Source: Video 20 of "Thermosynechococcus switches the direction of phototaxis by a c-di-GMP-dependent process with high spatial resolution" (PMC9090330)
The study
The authors film live cells of the thermophilic cyanobacterium Thermosynechococcus vulcanus at 45°C, its normal growth temperature, and test how light colour, photoreceptors and type IV pili (surface filaments that extend, attach and retract) bear on movement over a surface.

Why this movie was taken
It is part of the direct imaging of pili in living cells. The strain carries a cysteine knock-in in the major pilin (PilA1 S114C), labelled with the dye DyLight488 maleimide. The single grey channel shows this dye. A 488 nm laser enters from the side through a prism (TIRF), so dye close to the glass surface is preferentially excited. One panel, one cell, at 45°C. No separate phototaxis light is mentioned for this movie. Field 26.0 × 19.5 µm. The printed clock runs from 0.00 to 7.10, presumably seconds, over 143 frames (about 0.05 s per frame; the methods state 0.1 s resolution, so the true interval is slightly uncertain).

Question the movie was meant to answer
Where around the cell, and when, do labelled pili appear near the glass, and how does this relate to what the cell body does?

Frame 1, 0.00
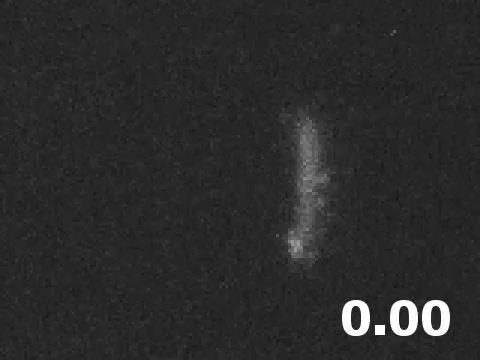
This rod-shaped cyanobacterium crawls by type IV pili, thin filaments of the pilin PilA1. In these machines generally, one ATPase motor adds pilin subunits from the inner membrane to extend the filament, the tip sticks to a surface, and a second motor pulls subunits back into the membrane, dragging the cell toward the anchor. In rod-shaped cyanobacteria, the machinery is often concentrated at the poles, so the direction of travel depends on which pili are deployed and on which side. Here DyLight488 bound to the S114C cysteine marks exposed PilA1, and the evanescent field favours filaments close to the glass. The movie can therefore test where pili emerge and whether the body shifts when they shorten.

At the start, the cell lies lengthwise along the glass, about 8 µm long. Its whole body glows, probably from labelled pilin in the envelope, perhaps with some pigment autofluorescence. One pole carries a brighter patch, offset to one flank, which could be clustered pilin, short pili, or a pole pressed nearer the glass. Faint, ragged signal also protrudes from the opposite flank near mid-cell, but no distinct long filament is resolved. A single frame cannot tell whether the cell is moving or whether any pilus is extending or retracting.

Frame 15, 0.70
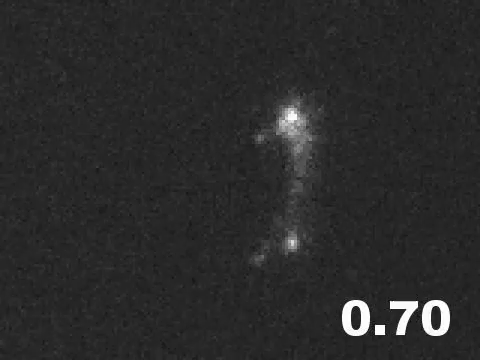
The cell now shows labelled pili at both poles, both reaching out to the same flank. Faint PilA1 signal first fringes both sides of the initially dim pole. By 0.45 a separate spot appears about 2 µm out from the opposite pole and stays put through 0.70, as expected of a pilus tip stuck to the glass. Because it appears already at that distance, the filament may have settled into the evanescent field rather than being seen extending. A second spot comes up off the brightened pole from about 0.60–0.65.

Meanwhile the mid-cell glow dims and the ragged flank signal fades, while the poles become compact and bright. Bleaching could contribute but cannot explain the brightening; probably the poles press closer to the glass as the middle lifts, or pilin concentrates there. The brightened pole advances roughly 0.7 µm and mid-cell nearly 0.6 µm toward the pili, mostly after 0.50, while the opposite polar spot moves only about 0.3 µm. That is consistent with a sideways pull, but no filament visibly shortens yet, and the pole moving most has shown its first separate tip only at the end, so filaments out of the lit layer may already be working.

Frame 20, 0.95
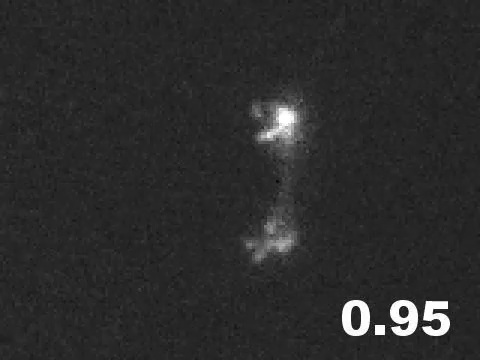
The cell now deploys several pili from each pole, all toward the same flank, and is probably starting to haul itself sideways. At the brighter pole, the isolated spot becomes joined to the body by a continuous PilA1-labelled strand by 0.80, supporting its reading as the outer part of a pilus. A second spot appears beside it at about the same time. The opposite pole gains a short projection nearer mid-cell and, from about 0.90, another beside its first pilus.

The outer ends stay nearly fixed while the body drifts about 0.3–0.5 µm toward them, so the exposed pili shorten from roughly 2 to 1.6–1.7 µm. Retraction of anchored filaments fits this better than free drift, at very roughly 1.5 µm/s, though the blurred poles make that uncertain. The strands brighten as they shorten, perhaps because they are drawn closer to the glass; added filaments could also contribute. With both poles pulling together, the cell translates broadside without turning appreciably.

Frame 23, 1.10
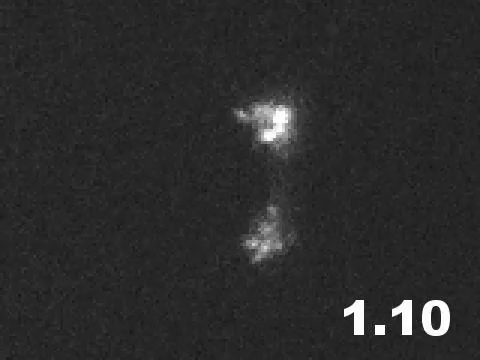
The cell keeps reeling itself sideways while putting down new pili on the leading flank, so pulling and reaching overlap. At the brighter pole, the lower strand's outer end stays nearly fixed as the polar core moves about 0.3–0.4 µm toward it, until the strand almost merges with the body. The opposite pole likewise closes on its two stationary outer ends, and the faint mid-cell glow shifts the same way. This strengthens the case for retraction of anchored pili, at roughly 2 µm/s given the blurred edges.

At 1.05, the brighter pole gains a faint PilA1 tip about 1 µm beyond its earlier upper spot. By 1.10 the tip is brighter and joined to the pole, but no farther out. It probably extended quickly or settled into the evanescent field, then stuck. Another spot appears at 1.05 on the mid-cell side of the opposite pole, perhaps a short pilus or a patch of envelope touching down. Fresh anchors ahead could keep the pull going as older pili run out.

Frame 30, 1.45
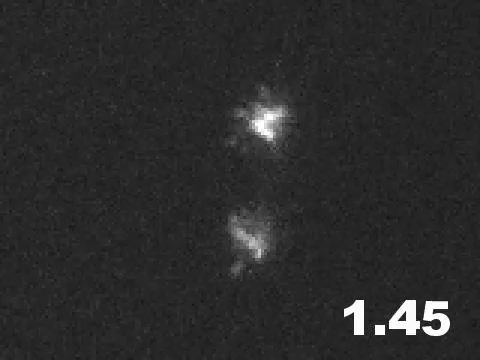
The cell keeps hauling itself sideways without a real pause while its dimmer pole deploys a second set of pili. That pole advances almost evenly, about 0.7 µm over the interval, or 2 µm/s. Two faint PilA1 spots appear beyond it at 1.20, and by 1.30 strands join them to the body in a V. Their outer ends stay nearly fixed while the pole closes on them; the strand at the cell's end shortens from about 2 to 1.5 µm. Because the pole was moving before these tips appeared, the fresh anchors probably take over from older pili as those are spent, rather than restarting a stopped cell.

The brighter pole is slower, hesitating for no more than about 0.1 s and then advancing steadily, about 0.5 µm in all. Its earlier tip stays in place as the core closes on it, and another tip holds nearby from 1.20 with no shaft visible yet. The two poles therefore pull at different rates, perhaps because they have different numbers of engaged pili or different loads. At 1.40 the brighter pole adds a short projection off its end, so deployment is not strictly sideways. The opposite pole's mid-cell spot shifts slightly with the body and fades, favouring an envelope patch over an anchored pilus.

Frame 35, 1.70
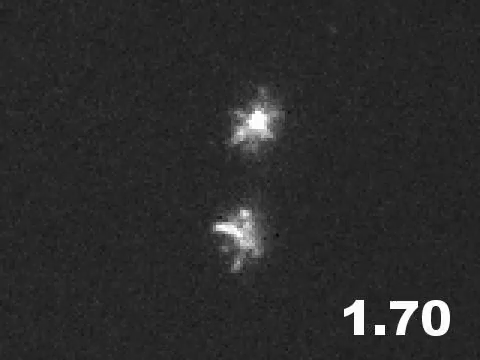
The cell's brighter pole now speeds up, drawn toward an attached pilus. The isolated PilA1 spot on its leading flank becomes linked to the pole by a strand at 1.50, then stays nearly fixed while the pole advances about 0.5 µm and the strand shortens from roughly 2 to 1.5–1.6 µm. That fits delayed retraction or tightening of an already anchored filament, at roughly 2 µm/s. The dimmer pole advances about 0.6 µm, so the brighter one nearly matches its pace without closing the gap and the cell keeps moving broadside. The brighter pole's core becomes compact, perhaps as retracted filaments gather or the pole presses down.

The dimmer pole deploys a new leading-side pilus at 1.55, reaching nearly 1 µm beyond its previous edge. Its appearance within one frame suggests it settled onto the glass, though very fast extension is possible. Its tip then stays put as the strand brightens, consistent with adhesion and tension. The end-directed pili of both poles scarcely change, so not every visible pilus need be pulling.

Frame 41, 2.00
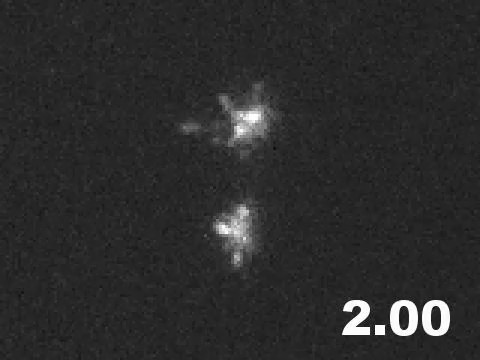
The cell keeps creeping broadside while its brighter pole reaches much farther ahead. Both poles advance only about 0.3–0.4 µm, or roughly 1 µm/s, slower than in the last bursts. At the dimmer pole the leading pilus's outer end stays put as the body closes on it, so the exposed strand shortens further and dims, consistent with a nearly spent anchored filament.

The brighter pole first gains an oblique PilA1 pilus at 1.75–1.80, whose tip then hardly moves. At 1.85 a faint streak appears well ahead of this pole, and by 1.90 it is a distinct rod ending about 4 µm from the polar core. Its outer part lights up at full reach, suggesting a filament already extended out of view settled onto the glass. By 2.00 it dims and its inner stretch is barely traceable, but its tip is nearly fixed. The filament may be partly lifting or bleaching; clear pulling by it is not yet seen.

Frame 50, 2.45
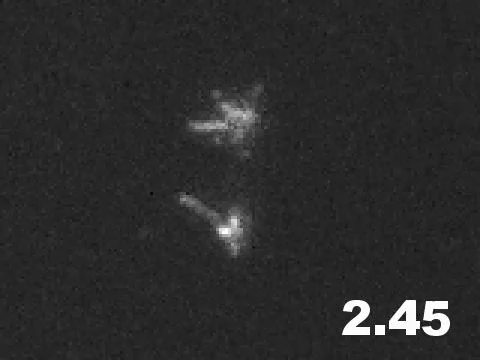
The cell now engages its long pilus and throws out a second long one from the opposite pole, both toward the leading flank. Until about 2.30 the body barely advances. The first pilus's outer end creeps in by up to 0.5 µm, suggesting that its tip slips or its slack is taken up. By 2.40–2.45 its strand is bright and continuous, which argues against bleaching as the cause of the earlier dimming, and the pole moves about 0.4–0.5 µm along it. Overall the exposed filament shortens from nearly 4 to about 3 µm, so retraction with imperfect anchoring is likely.

At the opposite pole, a PilA1 spot appears at 2.25–2.30 about 3 µm ahead, and by 2.40 a strand slanting toward the mid-cell side joins it to the body. Its far part lighting first again suggests landing on the glass; the tip then holds while this pole creeps forward. The pole with the first long pilus, the brighter one since 0.70, now has the fainter core, probably because it has lifted slightly, since uniform bleaching would not spare the other pole.

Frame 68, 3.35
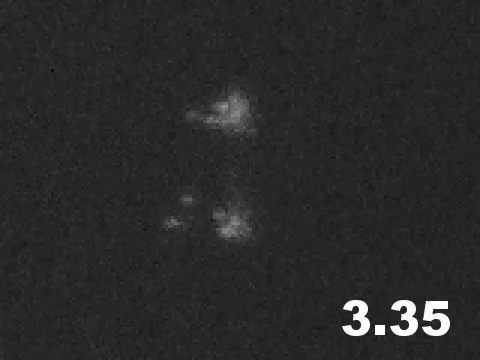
The cell finishes one pull and then stalls: it still retracts pili, but they no longer haul it forward. The pole with the long horizontal pilus advances a last 0.4 µm by 2.60 while that strand is continuous, then stops as it shortens and fades. At 2.50 the other pole, the one with the slanting pilus, gains an isolated PilA1 spot over 4 µm ahead. From 2.60 the spot moves steadily inward by about 1.6–1.7 µm, at roughly 2 µm/s, while the polar core fails to advance and if anything slips back slightly. This fits a pilus retracting with its tip free or slipping, its shaft arched out of the evanescent field, although a moving contact point on a bent filament is possible. The rate matches earlier pulls, so the missing ingredient is probably grip rather than motor activity.

The slanting pilus's tip stays put until about 3.20, then slips in by some 0.2–0.3 µm. Its shaft disappears between 3.05 and 3.20, probably by lifting or detaching, leaving only the tip. A new spot beside the stalled pole's long pilus, from 2.65–2.70, creeps in about 0.6 µm by 3.25 without moving that pole. Overall dimming may add bleaching to these losses.

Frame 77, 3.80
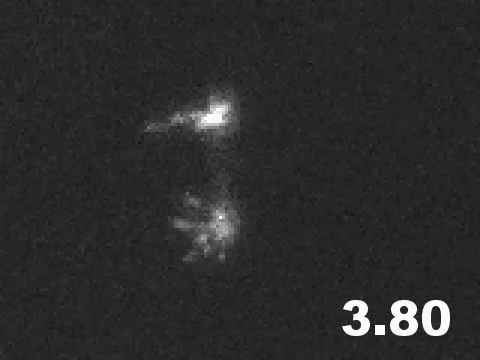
The cell regains its grip and the broadside haul restarts, one pole before the other. The pole that had carried the long horizontal pilus moves first, from about 3.45, toward a leading tip that has already stopped sliding. At the other, dimmer pole the sliding pilus tip still creeps in another 0.2–0.3 µm until about 3.65. Its outer end then stops, the missing shafts of this pilus and the slanting one reappear, and this pole's main advance begins. Both filaments had therefore probably arched off the glass, not detached. The simplest reading is that retraction took up slack until the tips held and the filaments pulled taut.

From 3.50 to 3.80 the dimmer pole advances roughly 0.5 µm, mostly after 3.60, and the opposite pole about 0.8 µm, at roughly 2–3 µm/s. Both poles brighten, especially the faster one, as if tension draws them down to the glass; this recovery argues against bleaching as the main cause of the earlier dimming.

Deployment continues during the pull. Spots land beyond the slower pole's end from about 3.45–3.50 and become part of a fan of pili by 3.70. At 3.80 the faster pole gains, within one frame, a pilus reaching nearly 4 µm ahead, too recent to show whether it pulls.

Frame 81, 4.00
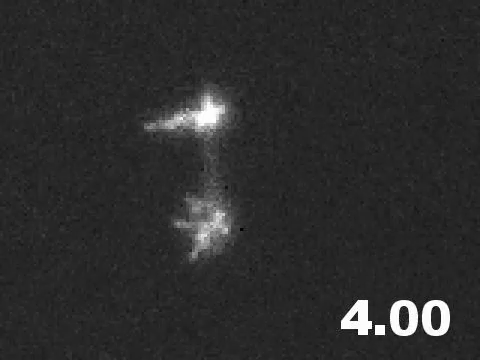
The cell's newest long pilus now bears load, and both poles are hauled broadside together. Between 3.80 and 3.85 its beaded PilA1 signal becomes a bright, continuous strand, while the polar core hardly shifts. The outer end then stays nearly fixed as the core advances about 0.4 µm by 4.00, shortening the strand from roughly 3.7 to 3.4 µm. So the filament probably flattened or pulled taut before the body followed, at about 2 µm/s. Its broader, brighter base could hold more than one pilus.

The opposite pole moves about 0.3 µm into its fan of pili. The middle pilus's tip holds while the body closes on it, and the slanting one nearly merges with the body. The end-directed pilus brightens into a continuous strand, and apart from a shift of about 0.2 µm as it lights up, its tip also holds, so it is probably anchored too, although it points too far toward the end to account for much of the sideways pull. Faint mid-cell glow becomes more continuous, perhaps as the middle is drawn toward the glass.

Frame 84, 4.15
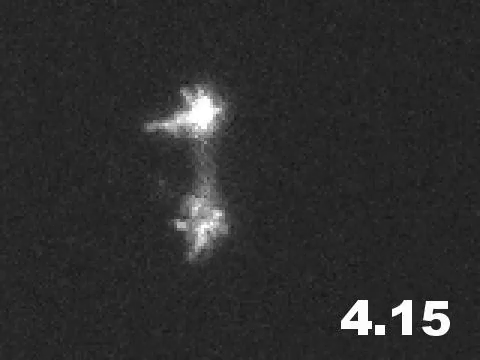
The cell's brighter pole is still hauled along its long pilus while it puts down a shorter one ahead. The long filament's outer end holds and the polar core advances about 0.3–0.4 µm, shortening the exposed strand to roughly 3.1–3.2 µm. That is again about 2 µm/s, as expected if retraction against a firm anchor continues. The core grows brighter and broader, probably as the pole is pressed down, though landing filaments could add signal. At 4.10 it gains an oblique PilA1 projection between its leading flank and its end, too new to show any pull.

The opposite pole keeps pace, moving about 0.4 µm. Its middle pilus tip stays put and brightens as the body closes on it, and the end-directed pilus keeps its tip in place as well, so both poles are now pulling against firm anchors. The mid-cell glow travels with the body and strengthens toward this pole, suggesting the middle is settling nearer the glass. A faint spot ahead of mid-cell from 4.10 may be another pilus tip landing, but no shaft links it to the cell.

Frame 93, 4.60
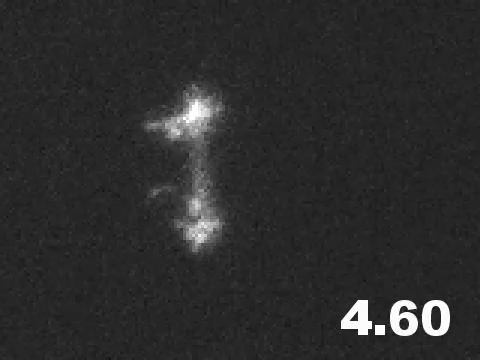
The cell's broadside haul slows, although its main pilus still holds. At the brighter pole, the long pilus's outer end stays fixed while the polar core advances only about 0.3–0.4 µm in 0.45 s, or roughly 0.8 µm/s, less than half the previous rate. A PilA1 spot appears beside this strand at 4.20 and persists, perhaps a second, shorter pilus, while the oblique projection fades without any clear pull. The opposite pole shifts about 0.2 µm; from about 4.30 its end-directed pilus draws in by roughly 0.5 µm at the tip without hauling the pole endward, so it probably lost its grip.

The faint spot ahead of mid-cell gives way between 4.15 and 4.20 to one about 0.8 µm nearer the opposite pole, so a filament may have touched down at a new point, or a second one landed. This contact strengthens and then stays nearly in place, and by 4.60 has become a curved filament about 1.5 µm long, pointing back toward the cell. Its curve suggests slack, and its inner end is unseen, so it is probably not yet pulling. Both poles dim, perhaps from reduced tension letting them lift, though bleaching could contribute.

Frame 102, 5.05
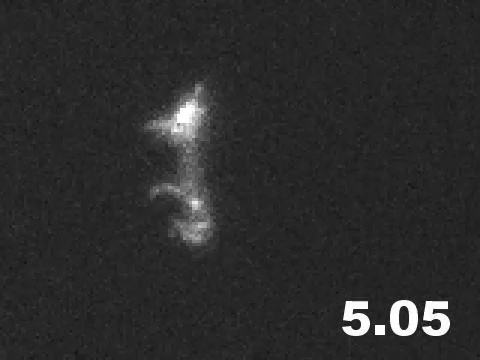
The cell's brighter pole keeps pulling while the opposite pole finally links to the curved pilus lying ahead of mid-cell. At the brighter pole, the leading pilus's outer end stays fixed as the polar core advances about 0.5–0.6 µm, mostly after 4.70, shortening the strand to roughly 2.3 µm. At about 1.2 µm/s, this suggests the anchor still holds. A PilA1-labelled projection sharpens off this pole's end from 4.75, and its tip stays put while the core moves away obliquely. It may be a stuck, trailing pilus that adds some drag, or a filament pressed down as the pole shifts.

The curved pilus lights up progressively inward from its stationary outer end, and by 5.05 it meets the body near the bright spot on the mid-cell side of the dimmer pole. It remains bowed, so it is probably still slack, and this pole advances only about 0.2 µm. Unequal pulling therefore begins to tilt the cell.

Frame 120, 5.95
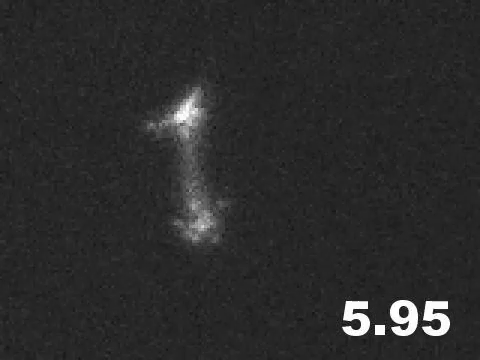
The cell stalls, with pili still attached at both poles but doing no visible work. The brighter pole's leading pilus keeps its tip in place and stays about 2.3 µm long, while the polar core fails to advance for 0.9 s. Its motor may have stopped or disengaged, or the stationary end-directed pilus may oppose the pull. Both strands and the cores dim gradually, so lower tension or bleaching could contribute.

The opposite pole also keeps a short leading-side pilus whose outer end does not move, so an anchor there fails to haul it too. Meanwhile it loses the curved pilus without gaining ground. That shaft fades first, leaving an isolated tip by 5.45–5.50 that slips inward about 0.5 µm by 5.65–5.70 and is gone by 5.95. This fits a slack filament losing its grip and retracting or lifting, supporting the idea that it never bore useful load.

This pole also shows a faint PilA1 spot on its trailing flank from 5.45–5.50, and a clearer projection there at 5.95, so deployment is no longer confined to the leading side. The pole drifts perhaps 0.2–0.3 µm that way, too little to call a pull.

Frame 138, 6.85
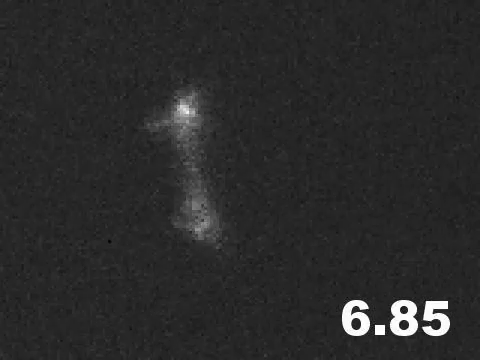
The cell remains stalled, with attached pili still producing no broadside travel. At the brighter pole, the leading pilus keeps its tip in place and stays about 2.2–2.4 µm long while its shaft dims. A filament can therefore stay stuck for nearly two seconds without shortening, which points to a paused or disengaged motor, or to a balanced load, rather than loss of grip. The sharp end-directed strand blurs into a compact core by 6.85, and the core's peak shifts perhaps 0.3 µm endward. This pilus may be retracting or lifting, but so small a shift could also reflect changing brightness within the pole.

The opposite pole loses its trailing-flank projection by 6.40 without being drawn that way, so that pilus or envelope patch did no clear work. By 6.70 PilA1 signal tapers about 1 µm off this pole's end, obliquely toward the trailing side, probably another short pilus landing. It fades by 6.85 without a pull. General dimming probably includes bleaching as well as reduced contact with the glass.

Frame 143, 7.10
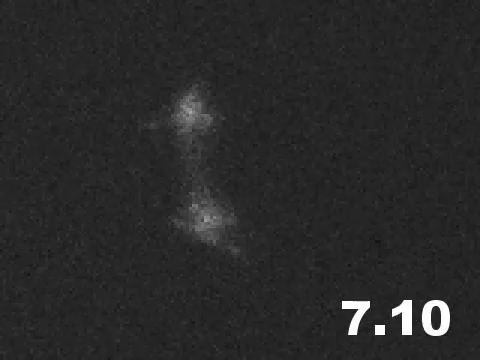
The cell ends the movie with new pili on its trailing flank and perhaps the first hint of a reversal. At the dimmer pole, the oblique PilA1 projection returns by 6.90 as a thin strand reaching about 2.5 µm from the polar core, so its fading at 6.85 was probably a brief lift, not loss. A second, shorter projection appears on the same flank at 6.95 and persists.

By 7.10 this pole has drifted roughly 0.4 µm toward them, and the brighter pole about 0.2–0.3 µm the same way while gaining a trailing-side bulge. The oblique strand does not shorten and its tip shifts outward, so retraction against a fixed anchor is not shown; relaxation of old leading-side tension or changes in glass contact could also move the apparent cores.

The brighter pole's leading pilus keeps its tip in place while its shaft fades, probably lifting or slackening. Mid-cell dims more than the poles do, suggesting that it lifts, with bleaching contributing.

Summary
This cyanobacterium crawls by type IV pili: filaments reach out, grip the glass and are generally reeled in by a retraction motor, dragging the body. Here, PilA1-labelled pili appeared at both poles, mostly on one flank, and the cell travelled roughly 6 µm broadside (about 6.5 µm at one pole, 5.5 µm at the other), perpendicular to its long axis.

From 0.50 to 2.00, the poles put down successive pili while the body closed on nearly fixed outer ends almost without pause, averaging nearly 2 µm/s. Longer filaments landed around 1.90–2.40, and one pole used its own until 2.60. From 2.60 to 3.40 the cell stalled as one tip slid inward about 1.6 µm, probably with poor grip. Hauling resumed from 3.45 as tips held and shafts reappeared, then slowed after 4.15. One pole continued pulling until 5.05, tilting the cell slightly. Thereafter the cell stalled with leading-side pili still attached at both poles. Near the end, trailing-flank pili appeared and the body drifted slightly back, without demonstrated pulling. The mid-movie dimming recovered fully, so it was mainly lost glass contact; the late dimming probably adds some bleaching.

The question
The movie answers this partly. Where is fairly clear: pili appear at both poles, mainly on the leading flank (1.45, 3.35, 4.60), with some end-directed and late trailing ones (7.10). Deployment recurs throughout, including during pulls. The body often advances as attached pili shorten against fixed tips, best seen at 0.80–1.45, 3.80–4.15 and 4.60–5.05. Attachment alone is not enough: a tip slips at 2.60–3.35, and held pili do no visible work at 5.05–6.85.

Pili off the glass are missed, so landing cannot be separated from extension, and out-of-sight filaments may contribute. One cell without controls shows correlation, not causation.

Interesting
1. Both poles pull toward the same flank, so the rod moves sideways. Such movement, with pili put out asymmetrically from both poles, is known in this species and implies that each pole can choose a side (PMC12288463). What sets the side here is unknown. The lateral 488 nm laser might be a cue, but in a companion TIRF recording (Video 19) one cell's pili shift from mostly one flank to mostly the other within ten seconds, so the choice need not be fixed. Reverse the laser, or excite a different dye at another wavelength, in many wild-type and photoreceptor-mutant cells.

2. Dim shafts regain signal as pulling restarts (2.40, 3.65), and the whole cell's signal rises nearly fivefold from 3.50 to 4.25. Tension may flatten filaments and draw the body down. I am moderately confident, since bleaching cannot restore signal, though landing filaments could add some. Alternate TIRF with epifluorescence, or vary penetration depth, while tracking the body.

3. A leading pilus stays attached at about 2.3 µm without shortening for nearly two seconds (5.05–6.85), and the other pole's short leading pilus holds too. The motors may pause, or end-directed and trailing pili may balance them. The stall is clear; the cause is uncertain. Image tagged retraction motors alongside pili, and cut opposing filaments by laser to see whether shortening resumes.

